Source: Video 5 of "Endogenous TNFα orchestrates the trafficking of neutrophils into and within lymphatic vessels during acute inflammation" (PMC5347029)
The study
The authors use intravital confocal microscopy of the cremaster muscle of living, anaesthetised mice to film neutrophils and lymphatic vessels during acute inflammation, and test what the cytokine TNFα does in their interactions.

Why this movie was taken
It is the anti-TNFα condition, to be compared with an isotype control antibody movie. A LysM-GFP mouse was given complete Freund's adjuvant plus antigen into the scrotum, then a TNFα-blocking antibody by the same route 4 h later; imaging began about 6 h after the adjuvant. Green: GFP-labelled leukocytes, mainly neutrophils. Red: anti-LYVE-1, lymphatic endothelium. Blue: anti-PECAM-1, endothelial cells. Single panel, 3D reconstruction. The display changes during the movie: first all signals with an opaque vessel, later a see-through vessel with selected neutrophils isolated as computed surfaces and their tracks coloured by time (bar, blue early to yellow late). One stack per minute; the small printed clock seems to run from 0 to about 68 min, but is hard to read. Scale bar 30 µm. Lymph flow direction is not labelled in the frames supplied.

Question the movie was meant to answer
How do neutrophils inside the lymphatic vessel move, in path, speed and direction, when TNFα is blocked?

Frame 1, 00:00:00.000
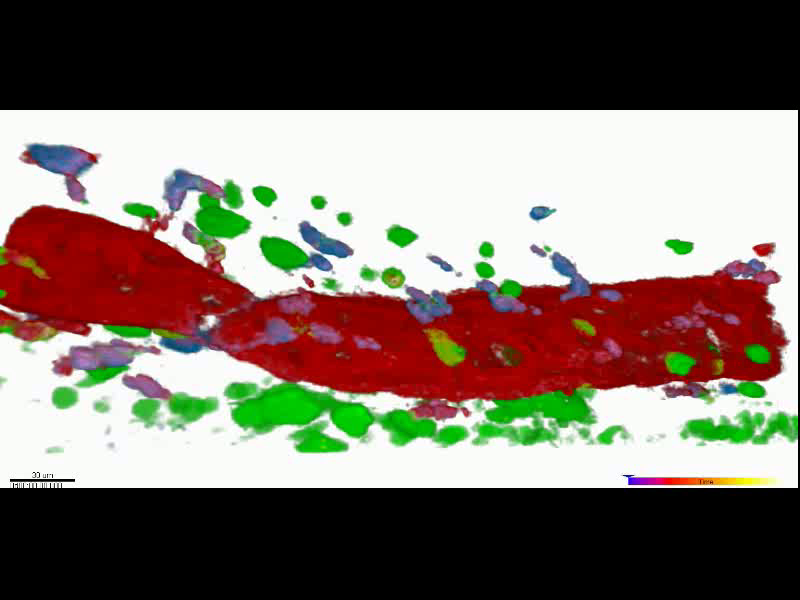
The movie shows an initial lymphatic vessel in inflamed cremaster muscle, an exit route for fluid and immune cells. Its LYVE-1-positive endothelium forms a tube about 45-50 µm across in its main segment. In inflamed tissue, neutrophils leave venules, cross the interstitium and can enter lymphatics. From other work, flow in such capillaries is slow, so leukocytes crawl along the inner wall rather than being swept away, using ICAM-1 for traction (PMC6426755); TNFα can probably raise ICAM-1 on lymphatic endothelium. Blocking TNFα therefore tests whether neutrophils already inside still crawl quickly and in a consistent direction.

About 6 h after adjuvant, and 2 h after the antibody, the tissue is still inflamed: many GFP-positive leukocytes crowd the interstitium, densest along one flank of the vessel. Most are probably neutrophils, but the largest bodies may be clusters or macrophages, which also express LysM. Several GFP patches lie on or within the wall, some overlapping LYVE-1, as expected of cells attached to or crossing it, though one still frame cannot show entry. The opaque wall hides the lumen. The vessel narrows sharply between two segments, possibly at a valve or branch. PECAM-1 appears in scattered pieces; several also carry LYVE-1 signal, so they could be separate LYVE-1-positive cells rather than fragments of blood vessels. Movement cannot yet be judged.

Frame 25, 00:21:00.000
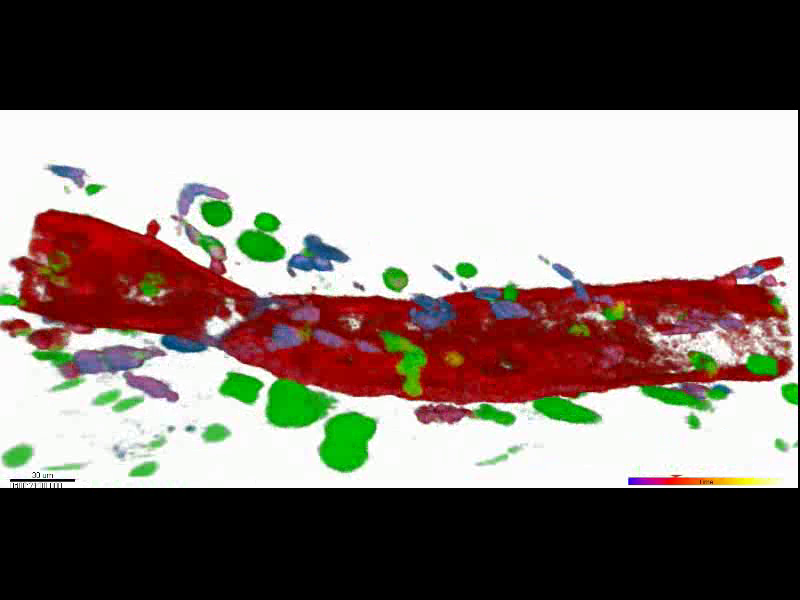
Under TNFα blockade the clearest activity is on the wall of the main segment. A GFP-positive patch overlapping LYVE-1 lengthens and creeps about 20 µm toward the narrowing over the first 17 min, only about 1 µm/min. At 15-17 min its leading part moves on and a smaller part stays behind, so it probably held two cells. From about 12 min another GFP-positive cell appears at the vessel's crowded flank and extends up the wall. By 20-21 min it meets the leading part, and the GFP signal forms a body 30-35 µm long, running around the vessel rather than along it. That is long for one neutrophil, so two cells have probably lined up. Both stay in full view on a wall drawn as opaque, which favours its outer surface; entry is not shown.

Outside, small leukocytes come and go within minutes while the largest bodies persist, fitting motile neutrophils beside slower clusters or macrophages. The dense flank band breaks into separate cells, and its GFP area roughly halves, perhaps by dispersal, though changing imaging depth could contribute.

The LYVE-1 tube keeps its calibre, with no visible contraction. Its gaps open and close between frames, so they probably reflect signal fluctuation, and GFP cells glimpsed through them are not necessarily new arrivals. Intraluminal crawling still cannot be judged.

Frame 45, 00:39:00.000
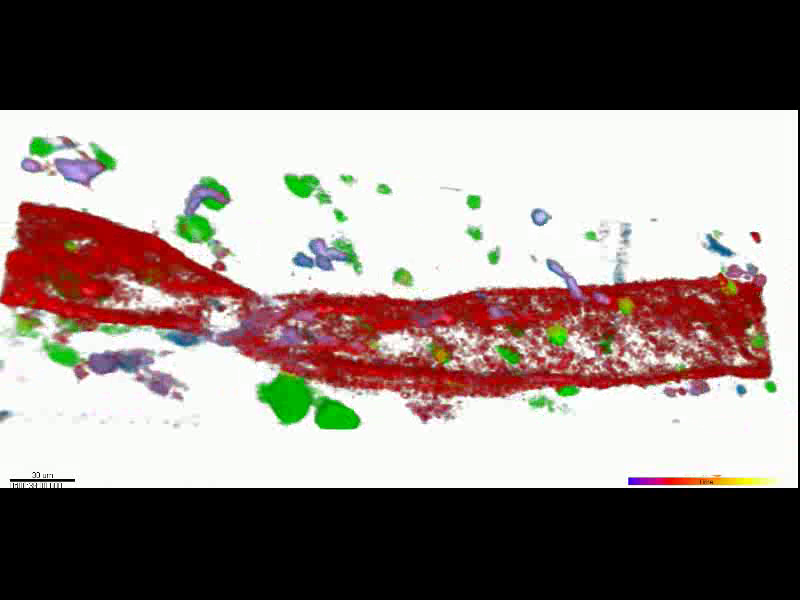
Under TNFα blockade, leukocytes at the lymphatic wall are moving, but only in short spells. The elongated GFP body on the main segment resolves into two lobes by 27 min and two separate bodies by 30 min, supporting the idea that it held two cells. Both shift toward the narrowing: the leading one goes roughly 20 µm, most of it between 27 and 31 min at about 4 µm/min, then almost stops; the trailing one covers about half that. Nearby, the smaller GFP patch overlapping LYVE-1 barely moves, so it is probably a firmly attached or arrested cell.

The pair stays in full view while the wall is drawn as opaque, which favours the outer surface of the near wall. It drops out at 37 min together with the large interstitial bodies and returns with them at 38 min, so that loss is a depth or signal change. By 39 min it is no longer distinct. The LYVE-1 wall then turns patchy along the whole tube at once, too uniform for real damage, and compact GFP cells farther along the main segment show through the gaps, so some cells lie behind the near wall. Entry cannot be inferred.

Leukocytes thin on the crowded flank and some appear opposite, but PECAM-1 structures, which should not migrate, vary there too, so tissue drift or depth probably explains much of this.

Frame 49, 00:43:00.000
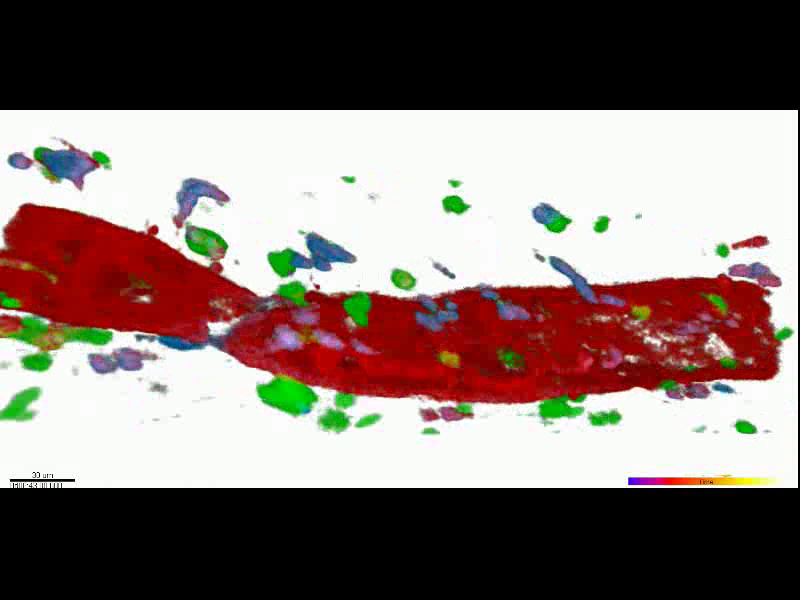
Leukocytes at the lymphatic wall differ in motility. Several GFP-positive patches along the main segment stay in place apart from a few µm of tissue drift, as firmly attached cells would. Two others move across the vessel rather than along it. One, seen through gaps in the LYVE-1 wall, goes about 18-20 µm in 3 min, 6-7 µm/min, toward the formerly crowded flank, then is lost. Another, near the narrowing, is probably the trailing cell of the earlier pair: it is elongated at 41 min, then becomes more compact and shifts about 10 µm toward the opposite flank by 43 min. Both are probably crawling, the first behind the near wall and the second, always in full view, more likely on the outer surface.

Outside, GFP cells gather against the narrower segment by 41 min and have partly separated by 43 min. One of the two large bodies beside the main segment shrinks abruptly, by cells leaving a cluster or by slipping out of the imaged depth.

LYVE-1 becomes nearly continuous again within one to two minutes, far too fast for endothelial repair, which supports the earlier reading of a signal change. Entry is still not shown.

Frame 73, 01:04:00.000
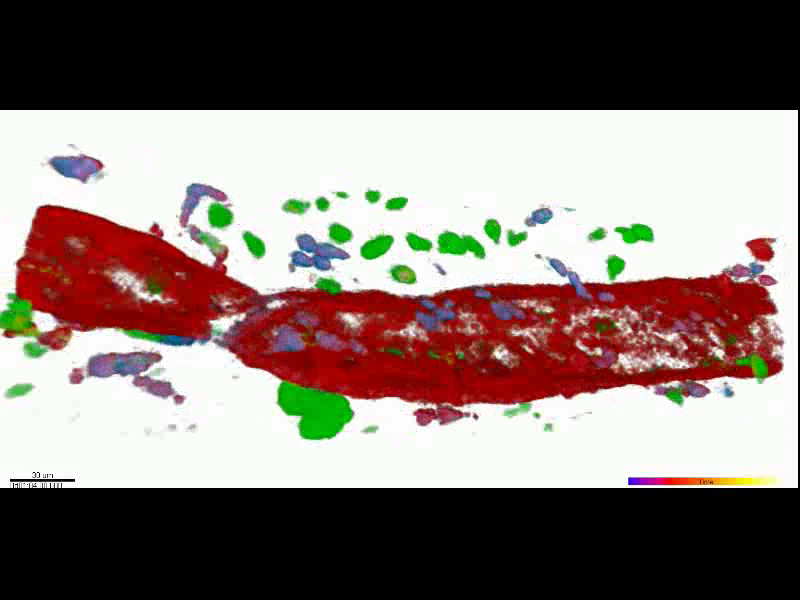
Under TNFα blockade, several cells at the lymphatic wall hold their positions while leukocytes shift outside it. On the main segment, a GFP patch overlapping LYVE-1 stays within a few µm until about 60 min, as a firmly attached cell would. In the narrower segment, a GFP cell shows at nearly the same site whenever the LYVE-1 wall thins, around 46, 60 and 64 min. If it is one cell, it has stalled, perhaps in the lumen or on the far wall. An elongated cell appears near the main segment's edge at 56-57 min, shifts about 10 µm inward by 61 min, then is lost. No sustained directional crawling is visible.

Along the flank opposite the large cluster, separate GFP cells jump from about 4 to 16 between 55 and 56 min, just as the LYVE-1 wall thins, fall back by 59 min, then reach about 17 at 64 min. PECAM-1 structures there do not multiply, but so abrupt a jump is too fast for a whole row of cells to walk in, and the other flank's LYVE-1 edge fades at 60 min, so changing depth explains much of it; slower recruitment is not excluded. The large cluster regains its size by 44 min and persists against the vessel, so its earlier shrinkage was probably a depth effect.

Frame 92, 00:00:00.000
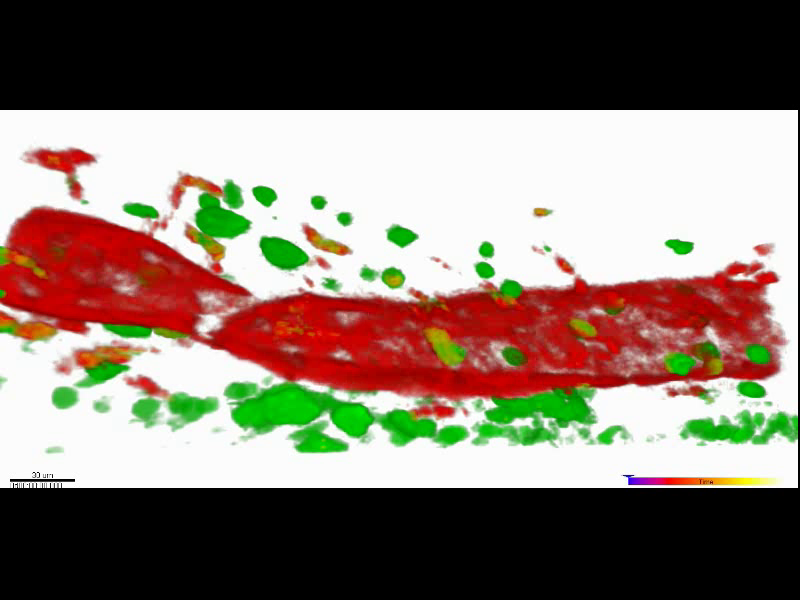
In the last four minutes of recording, the leukocytes opposite the large cluster swing from minute to minute: their GFP area halves by 66 min, returns by 67 min and falls to a third by 68 min, while the nearby LYVE-1 edge also fades and returns. Cells cannot leave and refill the flank that fast, which favours changing depth or signal over recruitment. The large cluster stays in place.

The sequence then returns to its first time point, so the reappearing band of leukocytes is not a new influx. With the wall made translucent, several GFP-positive cells show within the vessel's outline at the start, including an elongated one about 20 µm long in the main segment and rounder ones farther along. In the narrower segment, a dim GFP patch lies near the site seen at 46-64 min, fitting a long-stalled cell. Projection alone cannot prove that any are in the lumen.

With PECAM-1 hidden, nearly all the scattered PECAM-1 structures outside the vessel keep LYVE-1 signal, and some carry GFP, so most are unlikely to be pieces of blood vessel. Resident LYVE-1-positive macrophages, perhaps taking up antibody, would explain their immobility, though signal spillover is possible.

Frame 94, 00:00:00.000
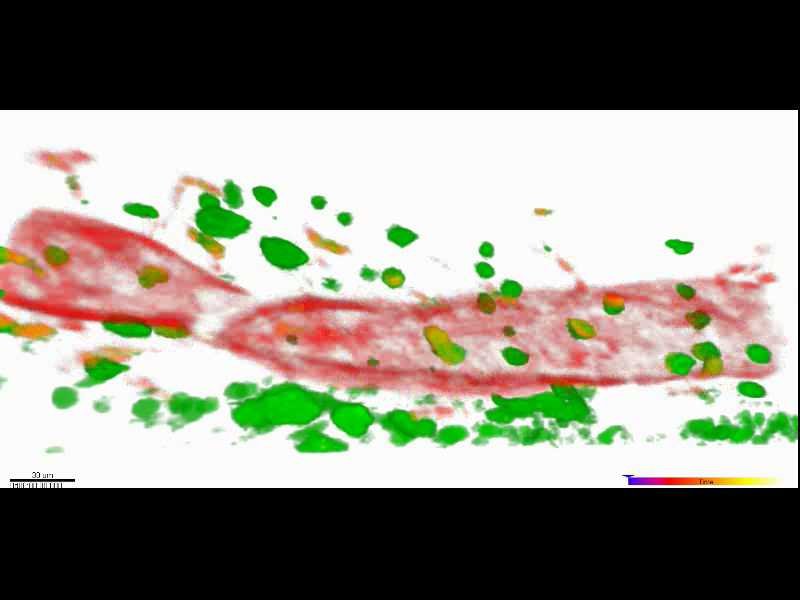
No biological time passes here: the cells stay in place while the LYVE-1 wall is rendered more transparent. This exposes the vessel's starting population, with roughly a dozen cell-sized GFP-positive bodies within the outline of the main segment and two or three in the narrower one. Most are compact, about 10 µm across, as expected for single neutrophils.

Several that were dim or hidden now stand out, including two near the far end of the main segment and two in the narrower segment. They therefore lie behind the near wall, in the lumen or against or beyond the far wall. Cells already bright before the fade could be on the near wall or behind gaps in it. A few bodies only about 5 µm across may be parts of cells or debris.

If many are luminal, neutrophils were inside by about 6 h despite TNFα blockade, though some could have entered before the antibody. My earlier statement that no sustained directional crawling was visible applied only to cells not hidden by the opaque wall, so it needs retesting.

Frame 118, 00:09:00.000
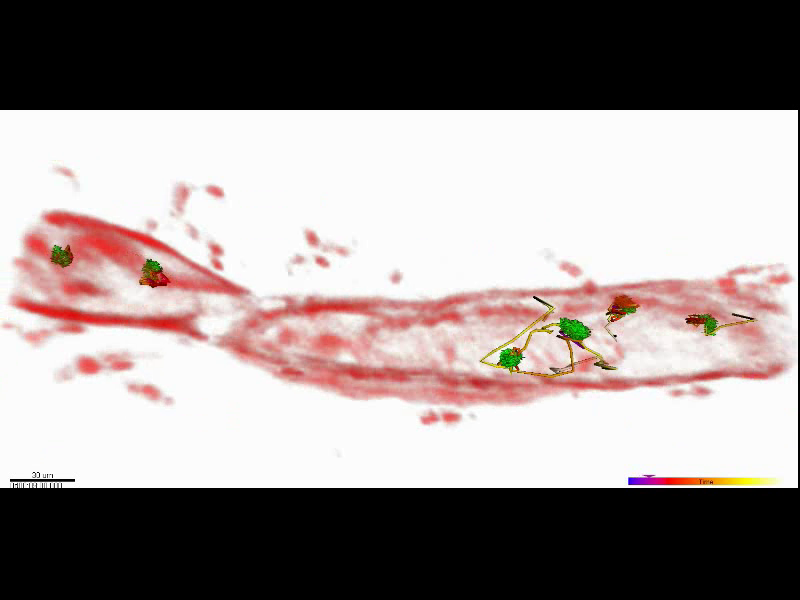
Six neutrophils selected by the authors, four in the main segment and two in the narrower one, now hold their sites within the vessel's outline rather than travelling along it. The other GFP-positive cells are hidden, not gone. Over 9 min most stray only a few µm, less than a cell diameter; the one nearest the narrowing stays within about 3 µm. The exception is its neighbour in the main segment, which swings back and forth by 10-15 µm, stretching away from the narrowing at 1 min and reaching toward it at 7 min, and ends close to where it began. Such probing without progress suggests cells still adhering and remodelling their shape but lacking persistent polarity, which would fit weakened TNFα-dependent guidance; only the control movie can test that.

The drawn tracks also cover later times. Both narrower-segment tracks stay tightly knotted throughout, supporting the long-stalled cell noted earlier. Three main-segment tracks later make excursions of roughly 20-40 µm, two of them looping or doubling back; some straight jumps could be mislinked cells.

Six is a selection, so it does not give the size of the luminal population; unselected bodies may lie on the wall or outside it, or may not have been followed.

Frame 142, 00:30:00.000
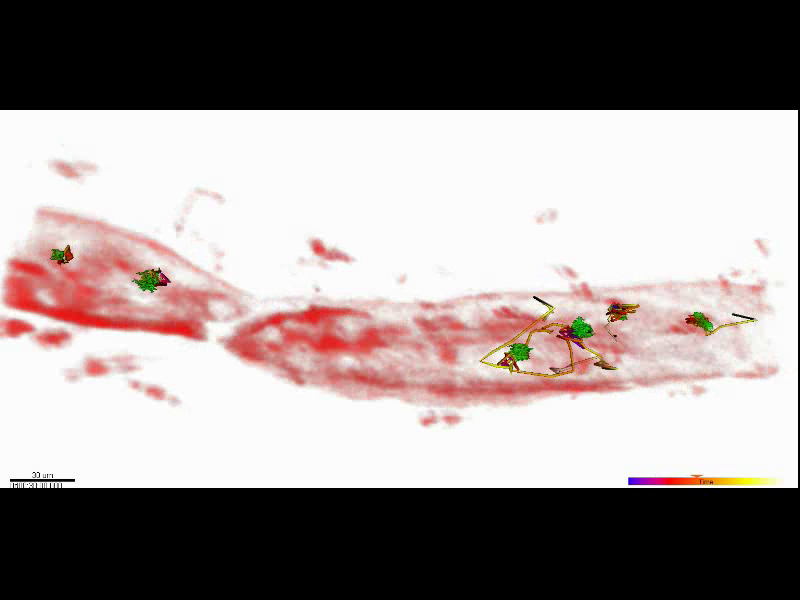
The six selected neutrophils remain confined through 30 min, so the stalled behaviour seen in the first 9 min was not just a brief pause. Each shifts back and forth by a few µm around its own site. The one nearest the narrowing moves about 4 µm toward it by roughly 12 min, then reverses and ends about 5 µm from its 9 min position, on the other side. The two narrower-segment cells make no net progress, and none overtakes another or shares a direction.

If these cells are luminal, staying put means they are either adherent or in very slow flow. Wobbling without advance would fit retained adhesion with weak polarity, though trapped or dying cells could look similar. The tracks' time code places their long excursions mostly after this point.

Both narrower-segment surfaces enlarge near 23 min and shrink within minutes, probably from changing GFP signal rather than cell swelling. At 30 min LYVE-1 fades along one flank and strengthens along the other, suggesting a depth shift, not wall remodelling.

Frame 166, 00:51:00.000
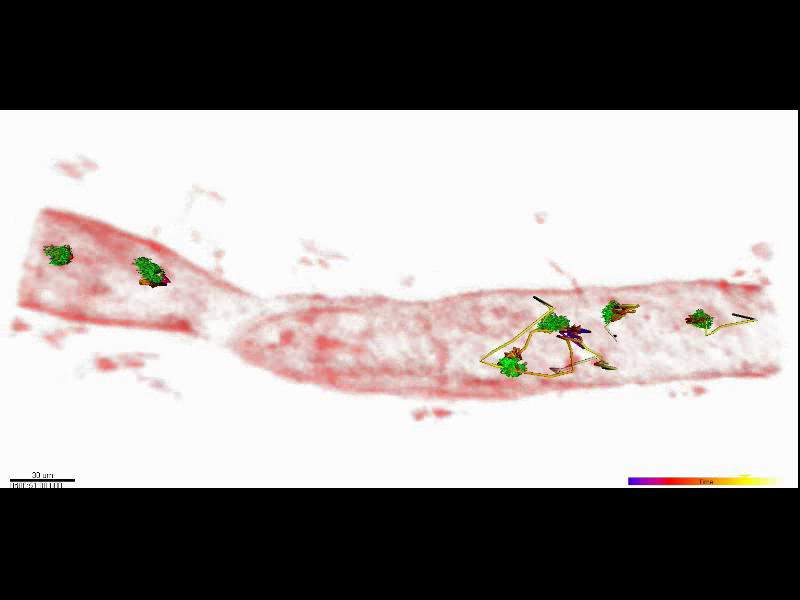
One main-segment neutrophil leaves its site between about 40 and 46 min, the first real break in confinement under TNFα blockade. The second cell from the narrowing edges toward it at 38-40 min, crosses the vessel toward the formerly crowded flank by 42 min, then turns through about a right angle and runs along that edge to reach its neighbour by 44 min. This covers roughly 40 µm in 4 min, close to 10 µm/min. It is the same crossing glimpsed through the LYVE-1 wall at 39-42 min in the first pass. At 44-45 min the two form one enlarged body. At 46 min they separate, and one cell travels back toward the vacated area, ending about 10 µm short of its centre at 51 min. The drawn tracks make the cells exchange places, but after the contact either could be the one that left.

The other four still wander only a few µm, up to about 10 µm, then return. The more distal main-segment cell repeatedly loses its surface but reappears in place, so its GFP probably flickers near threshold. One narrower-segment cell lengthens across the vessel without travelling along it. The crawling machinery therefore works, but movement is episodic, and no common direction has emerged.

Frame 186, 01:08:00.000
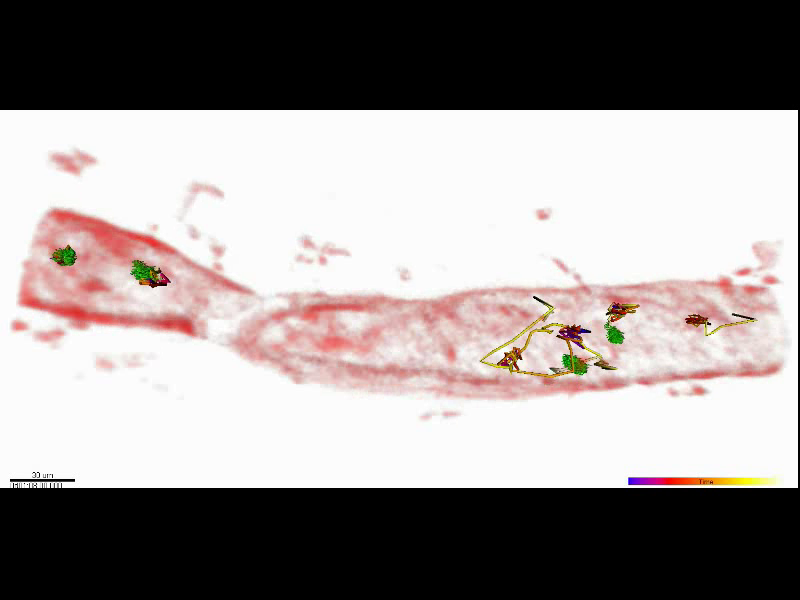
Under TNFα blockade, the main-segment neutrophils move widely but without holding a course. The cell nearest the narrowing goes about 15 µm farther toward it by 53 min, then reverses and reaches the vessel's opposite edge by 56-57 min, a net 35-40 µm or nearly 10 µm/min. It drifts back inward until 61 min and is then lost. Its neighbour heads the other way, covering about 30 µm by 55 min, stays near that flank until about 61 min, then turns back by 20-25 µm. A third leaves its long-held site after 61 min and drifts about 12 µm across the vessel. The most distal leaves its site at 53 min and moves about 24 µm away from the narrowing by 56 min, has slipped back about 10 µm by 58 min, and is then lost. Both narrower-segment cells stay put.

Bursts this fast show the crawling machinery works in at least some cells; persistence and shared direction are what is missing, probably through weak adhesive or guidance cues, though only the control can implicate TNFα. The lost cells may have detached, left the vessel or depth, or dropped below detection. Surfaces along most of these paths make mislinking less likely, but the fastest cell's jump of about 25 µm between 55 and 56 min could still join two cells.

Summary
Initial lymphatics drain fluid and immune cells from inflamed tissue. In other work, leukocytes that enter them crawl along the LYVE-1-positive endothelium, using ICAM-1 for traction (PMC6426755). Here, under TNFα blockade, many GFP-positive leukocytes, probably mostly neutrophils, crowd the vessel at 0 min. The dense band along one flank is much thinner by 43 min, through dispersal or a depth shift, while the largest bodies tend to persist. A few cells creep over the wall, probably on its outer surface; entry into the vessel is never shown.

The translucent replay reveals GFP-positive cells within the vessel's outline. All six selected neutrophils stay within about 10 µm of their own sites until about 40 min. Main-segment cells then become restless: one runs about 40 µm to its neighbour at 40-44 min, and from 51 to 68 min all four leave their sites, turn or disappear, with another burst of 35-40 µm in about 4 min. Both narrower-segment cells stay put for the whole hour. The cells therefore retain motility but rarely sustain it.

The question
With TNFα blocked, the selected neutrophils follow confined, meandering paths with little net progress and no shared direction. For most of the hour they are nearly stationary, with late, irregular bursts near 10 µm/min, within the 6-13 µm/min mean reported for crawling neutrophils (PMC6426755). Net displacement, from each cell's first to last position, is only about 2-28 µm, and the authors' closing arrows point in different directions. In the isotype-control movie, three arrows span roughly 150-230 µm and all point toward the same junction. That contrast supports a loss of persistence and shared direction, but it is one vessel per condition. The movie answers the path question clearly for these six cells, but speed and direction only partly: some identities are uncertain when cells meet or vanish, and lymph flow direction is unlabelled. Luminal position is likely but unproven in projection.

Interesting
First, the main-segment neutrophils mobilise after about 40 min while narrower-segment cells remain stalled, and two of them touch before one moves off. A local cue, contact, a flow change or waning blockade could explain this; confidence is low with six cells. Longer imaging with flow tracers and repeat antibody dosing would test it.

Second, the narrowing stays poor in LYVE-1 and carries PECAM-1 signal where that channel is shown. It could be a valve or a transition toward a collecting vessel, since LYVE-1 is described as restricted to lymphatic capillaries (PMC8161367). Confidence is moderate; PROX1, integrin-α9 and smooth-muscle actin staining would distinguish them. A valve might also affect where neutrophils stall.

Third, isolated, largely immobile structures around the vessel carry PECAM-1 signal and nearly all carry LYVE-1 signal too, some with GFP. They may be resident LYVE-1-positive macrophages positioned to influence neutrophil traffic, although antibody uptake or signal spillover could mimic this. Confidence is low to moderate; F4/80 and CD206 staining, single-label controls and macrophage depletion would test it.

